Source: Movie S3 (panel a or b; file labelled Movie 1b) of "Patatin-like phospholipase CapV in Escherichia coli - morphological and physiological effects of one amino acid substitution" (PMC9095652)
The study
The authors overexpress wild-type CapV, or a variant with one amino acid changed (Q329R), from an arabinose-inducible plasmid in E. coli and compare cell shape, division and other traits with cells carrying the empty plasmid.

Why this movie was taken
It is part of a time-lapse series following the cell division inhibitor MinC, which prevents assembly of the division protein FtsZ into a ring. The cells are an E. coli MG1655 derivative (PB318) making MinC fused to mCherry (red). Which plasmid they carry is unsure: most likely the empty vector pBAD28 (a) or wild-type CapV (b). Live cells were mounted on agarose pads with TB medium and imaged with a 100x objective. Single field, 7 frames; no clock or scale bar is visible in the frames seen, and the frame interval is not stated.

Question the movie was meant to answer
Where is MinC in each cell, and does its distribution change over time?

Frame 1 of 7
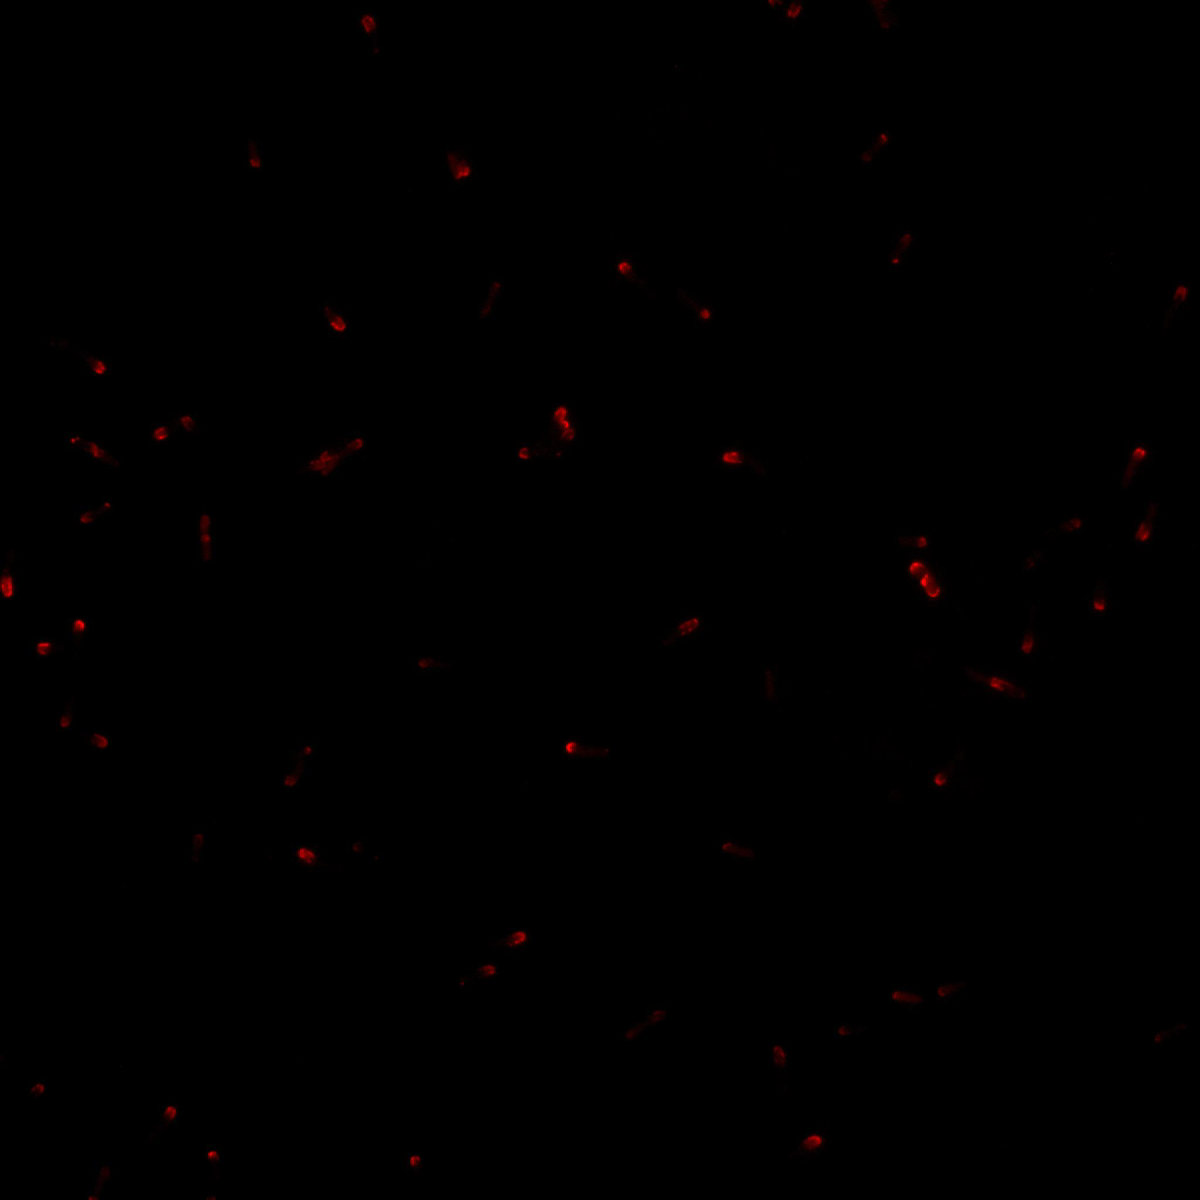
In most of these E. coli cells, MinC-mCherry is gathered at one pole, the asymmetry expected of a working Min system caught at one phase of its cycle. From other work, MinD-ATP binds the inner membrane and recruits MinC, while MinE stimulates MinD's ATPase and releases both. They diffuse through the cytoplasm and rebind at the opposite pole, usually within tens of seconds to a minute or so. Averaged over time, MinC is scarcest at midcell, so FtsZ can assemble its ring there and not at the poles.

Here the bright ends often form hollow caps, as expected for MinC on the membrane around a pole, while the rest of the cell is only faintly visible. Not every cell fits: a few carry signal at both ends, probably in transit between poles, and one elongated cell has its strongest signal near the middle. Two bright bodies have signal at their ends and at the junction between lobes, perhaps late-dividing cells in which each half holds its own MinC, or touching neighbours. Brightness differs between cells, probably with MinC level or focus.

One frame cannot separate oscillating MinC from MinC stuck at a pole. The test is whether the caps switch ends, and whether this persists in cells with this uncertain plasmid.

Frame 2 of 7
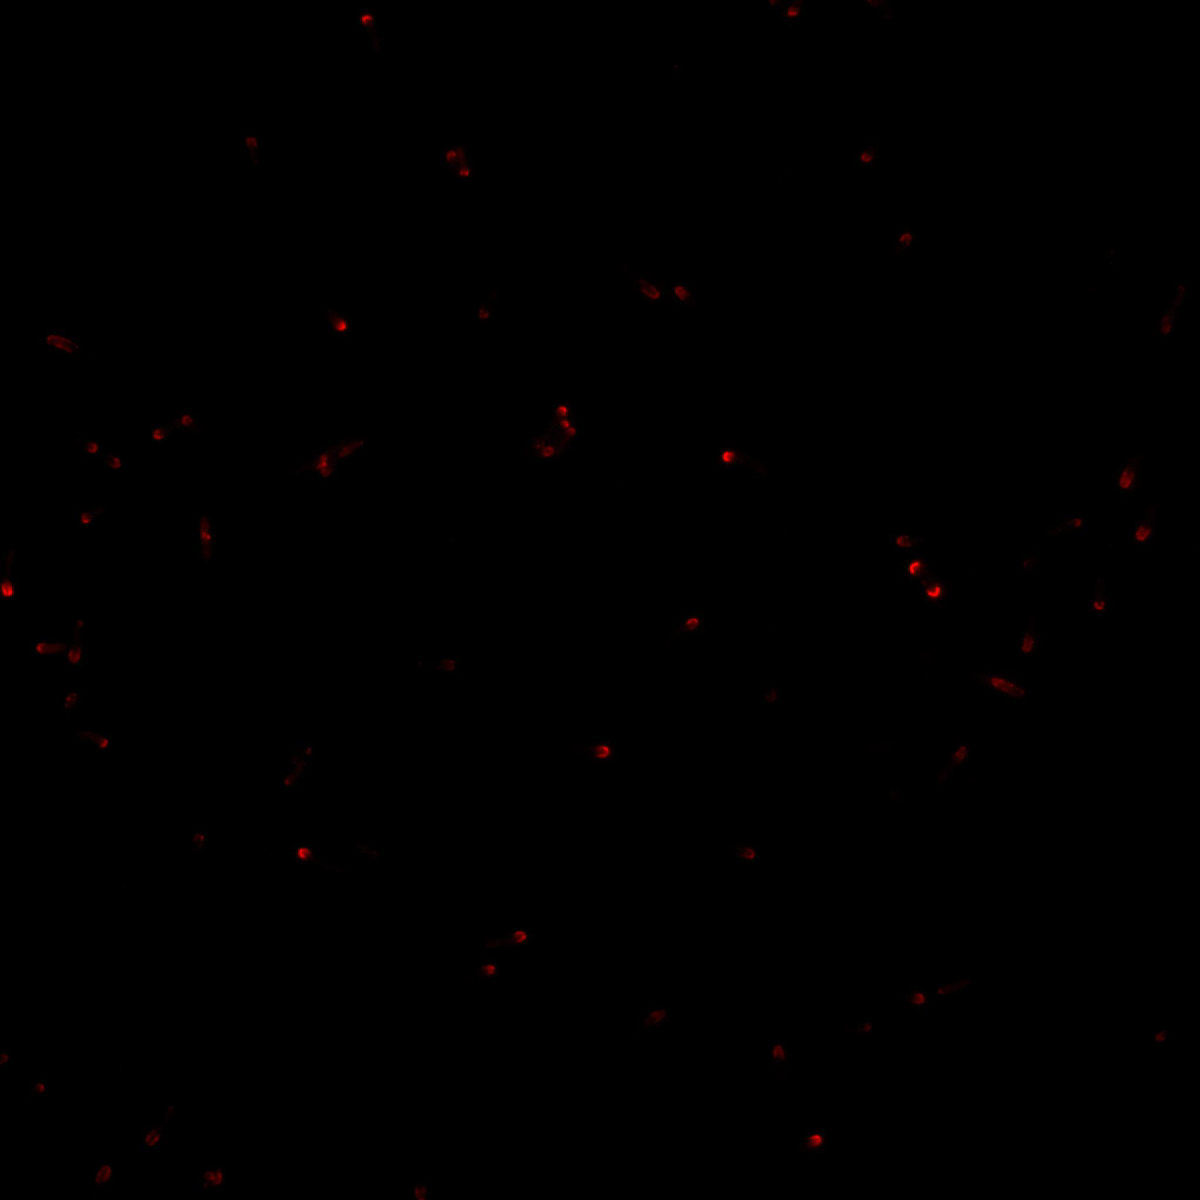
MinC is moving between poles, so in many cells it is not stuck: several MinC-mCherry caps have left one end and appeared at the other. The cell below the field's centre switched its bright cap to the opposite pole, and two neighbouring cells higher up both did the same. MinE has presumably released the MinD-MinC complex at the old pole, and MinD has rebound the membrane at the far one. Some cells with signal at both ends now have one dominant pole, supporting the transit reading.

Other cells keep the same pole but gather the signal from an elongated zone into a tighter cap, as expected when MinE strips a polar zone from its midcell edge. Caps that look unmoved may have oscillated between frames, since the interval is unknown.

In the brightest two-lobed body, MinC has left the junction and sits at both outer poles. This fits each half carrying its own oscillation, but the whole body is no longer than an ordinary single cell here. One constricting cell with a doubled wave, known from other work around septum closure (PMC4446092), could look the same.

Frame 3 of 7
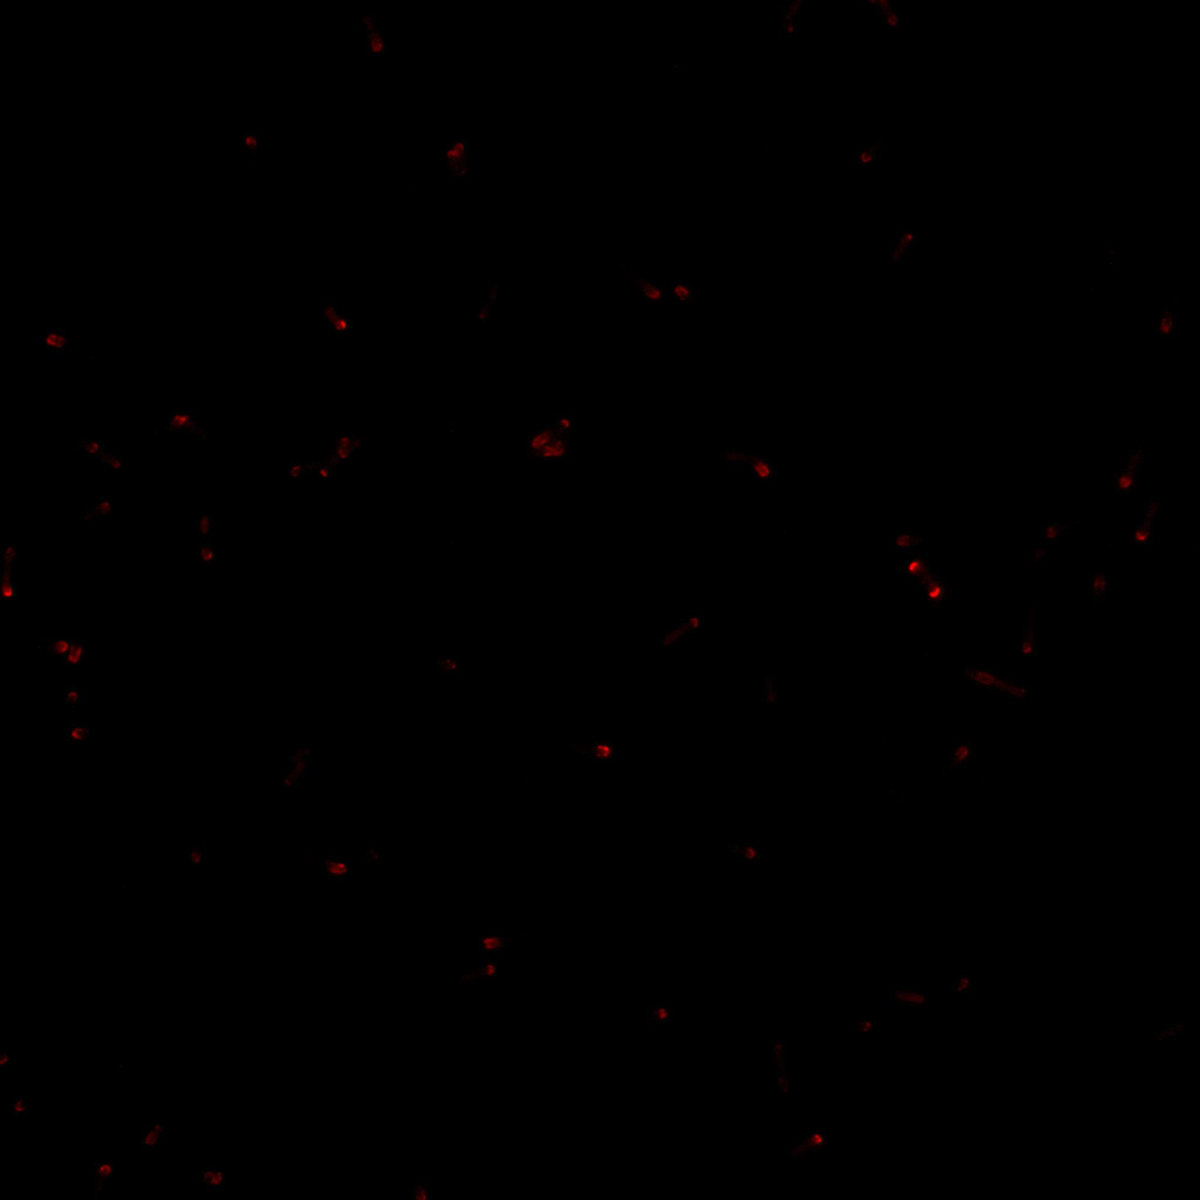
The Min system keeps cycling in each cell on its own timing. MinC-mCherry caps have changed ends again in several cells. The bright-capped cell right of centre now carries its cap at the opposite pole, with only a faint remnant at the old one, and cells toward the lower left and at the top edge have also switched.

Other cells show what is probably the release step. In the slanted cell just right of centre, and in another near the bottom edge, the cap has shrunk to a small polar spot while a weak signal extends along the body toward the other end. This fits MinE stripping MinD-MinC from the old pole, with freed protein beginning to rebind beyond it. Lower brightness there may simply be spreading, though bleaching could add to it.

The brightest two-lobed body keeps both outer caps but gains a haze between them, consistent with MinC starting back toward the junction. Neighbours at different phases argue for cell-by-cell oscillation, whose period these frames cannot give.

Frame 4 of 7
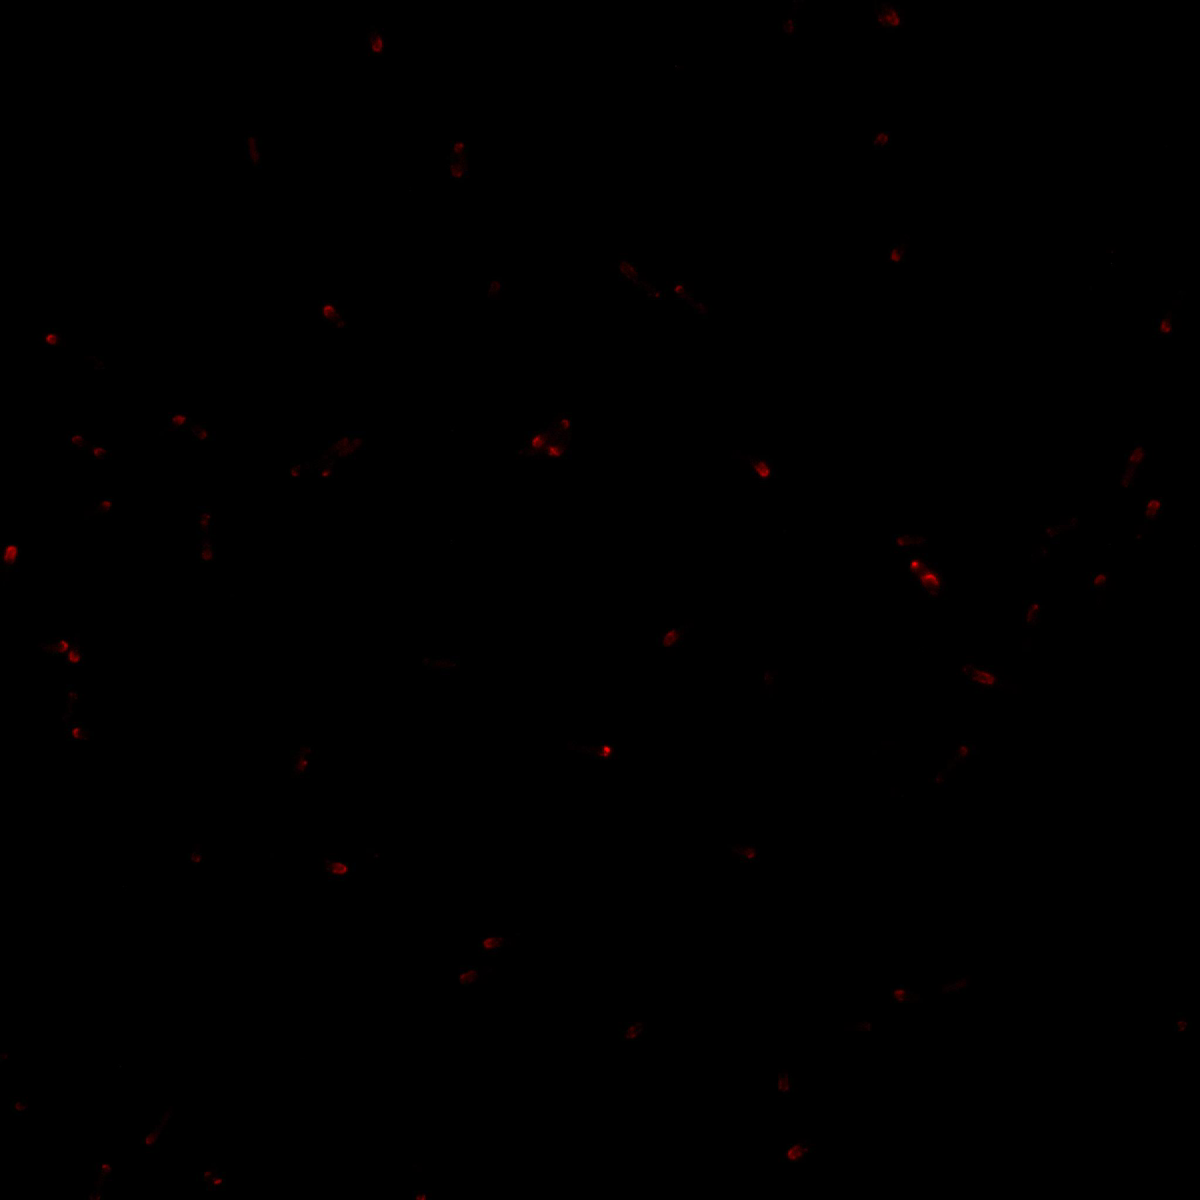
MinC has finished crossing in cells caught mid-release last time. The slanted cell just right of centre and the one near the bottom edge now carry a broad cap at the end where weak signal was building, with almost nothing at the old pole. This supports reading the shrunken spot as MinE-driven release and the faint zone as MinD-MinC rebinding. The left-edge cell and several along the right side have also switched.

Other cells are now in transit: in two neighbours above centre, the caps have dwindled to small spots while weak signal appears at their far ends.

In the brightest two-lobed body, the lower lobe's MinC has moved to its junction side, while the upper lobe keeps a smaller outer-pole cap. A doubled wave should bring both caps inward together, so this favours separate oscillations in two nearly or fully divided cells.

Some caps hold their pole, including the compact one below centre, but they may be mid-dwell or have completed a full cycle between frames.

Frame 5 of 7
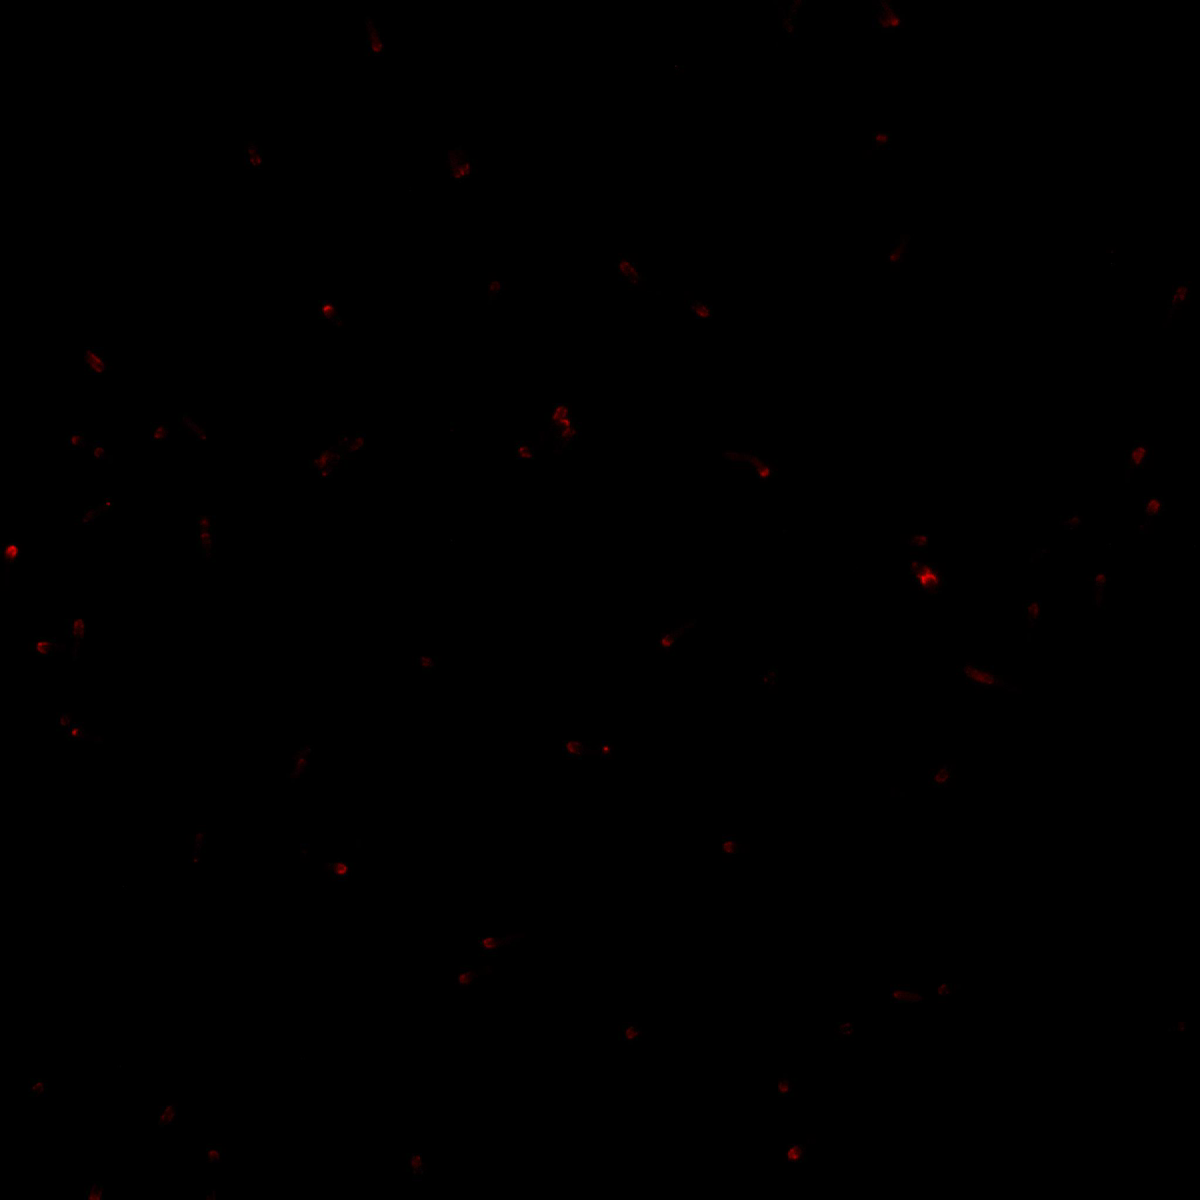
MinC keeps cycling, and cells caught mid-release last time have completed the crossing. The two neighbours above centre, which had shrunken spots and weak far-end signal, now each carry one cap at that far end. The compact-capped cell below centre, which seemed to hold its pole, now has a small remnant there and a new cap opposite, so it was not stuck. Toward the left edge, two adjacent cells moved MinC from their neighbouring ends to their far ends.

The slanted cell just right of centre and a brighter cell nearby have entered release again: a compact cap remains, with weak signal trailing toward the other pole. MinD-MinC is probably starting to rebind there while MinE strips the old zone.

In the brightest two-lobed body, the upper lobe has largely lost its outer cap and MinC is concentrated at the junction. A doubled wave could also end there, but the upper lobe's lag still favours separate oscillations.

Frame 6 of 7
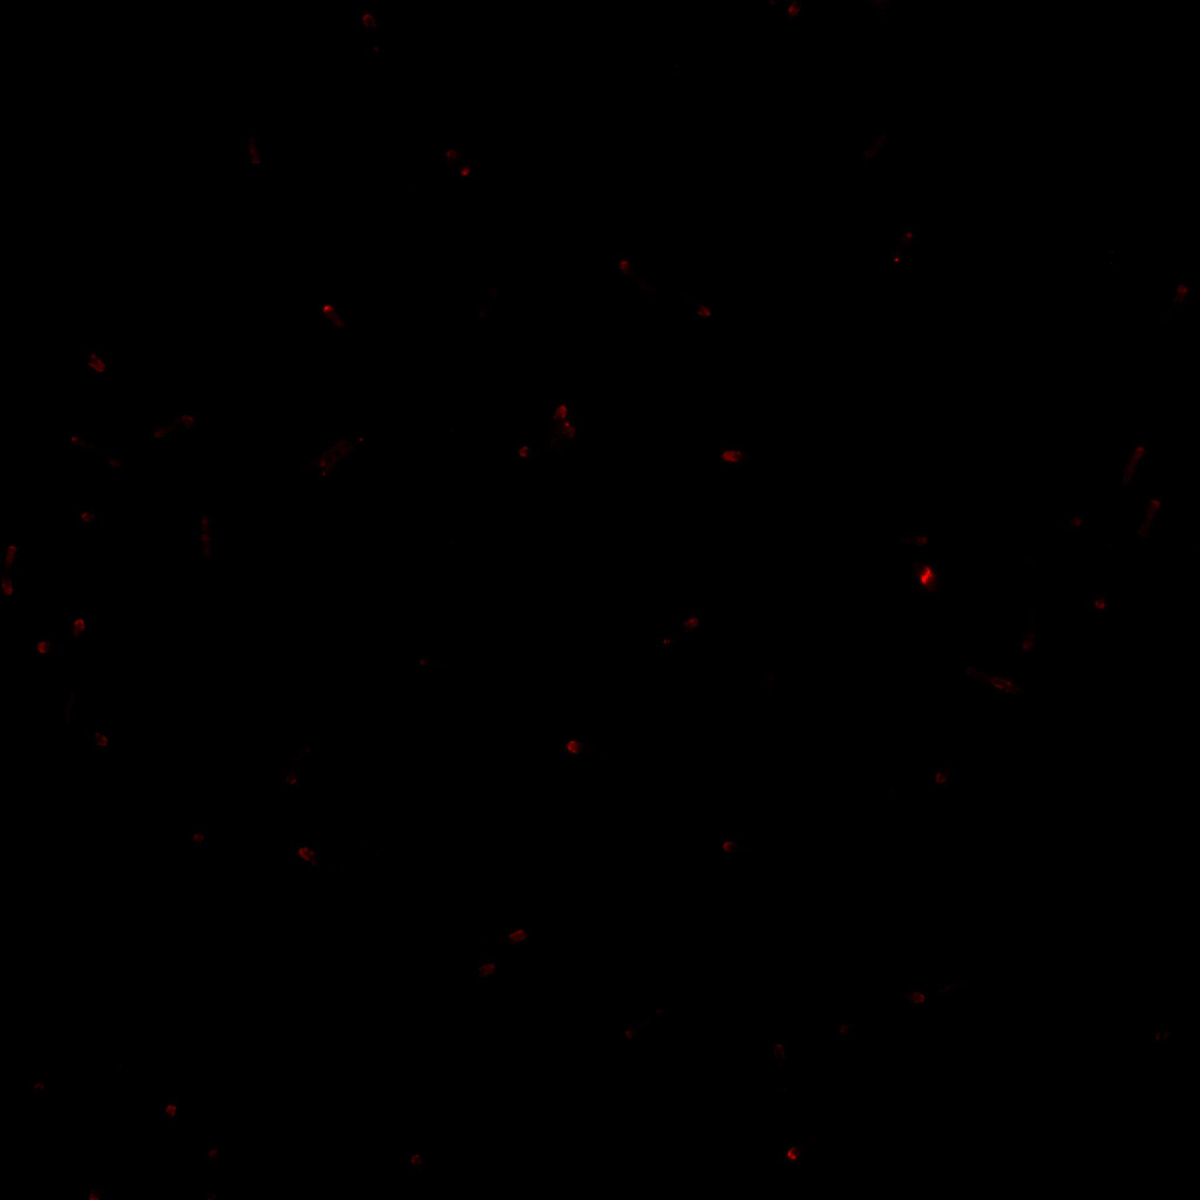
MinC has completed another round of crossings, and much of the field is back near its frame 1 arrangement: about seven in eight of the isolated cells that could be followed again hold most of their MinC-mCherry in the same half. A full there-and-back cycle therefore probably takes close to five frame intervals.

The release-then-rebind reading again predicted where MinC would go. The slanted cell just right of centre now has its cap at the end where weak signal was trailing, with only a small remnant at the old pole. The brighter cell nearby and the adjacent pair below centre have also filled their far ends. The slanted cell crossed between frames 3 and 4 and back between frames 5 and 6, so that half-cycle lasted between one and three intervals, consistent with the field.

In the bright left-edge cell, signal is now shared between both ends, so its lower peak need not mean lost protein. In the compact-capped cell below centre, MinE has probably stripped the last remnant, leaving one cap.

In the brightest two-lobed body, MinC is now almost all at the junction. Two divided cells briefly in step, or one doubled wave, could both give this, so it does not strengthen the separate-oscillations reading.

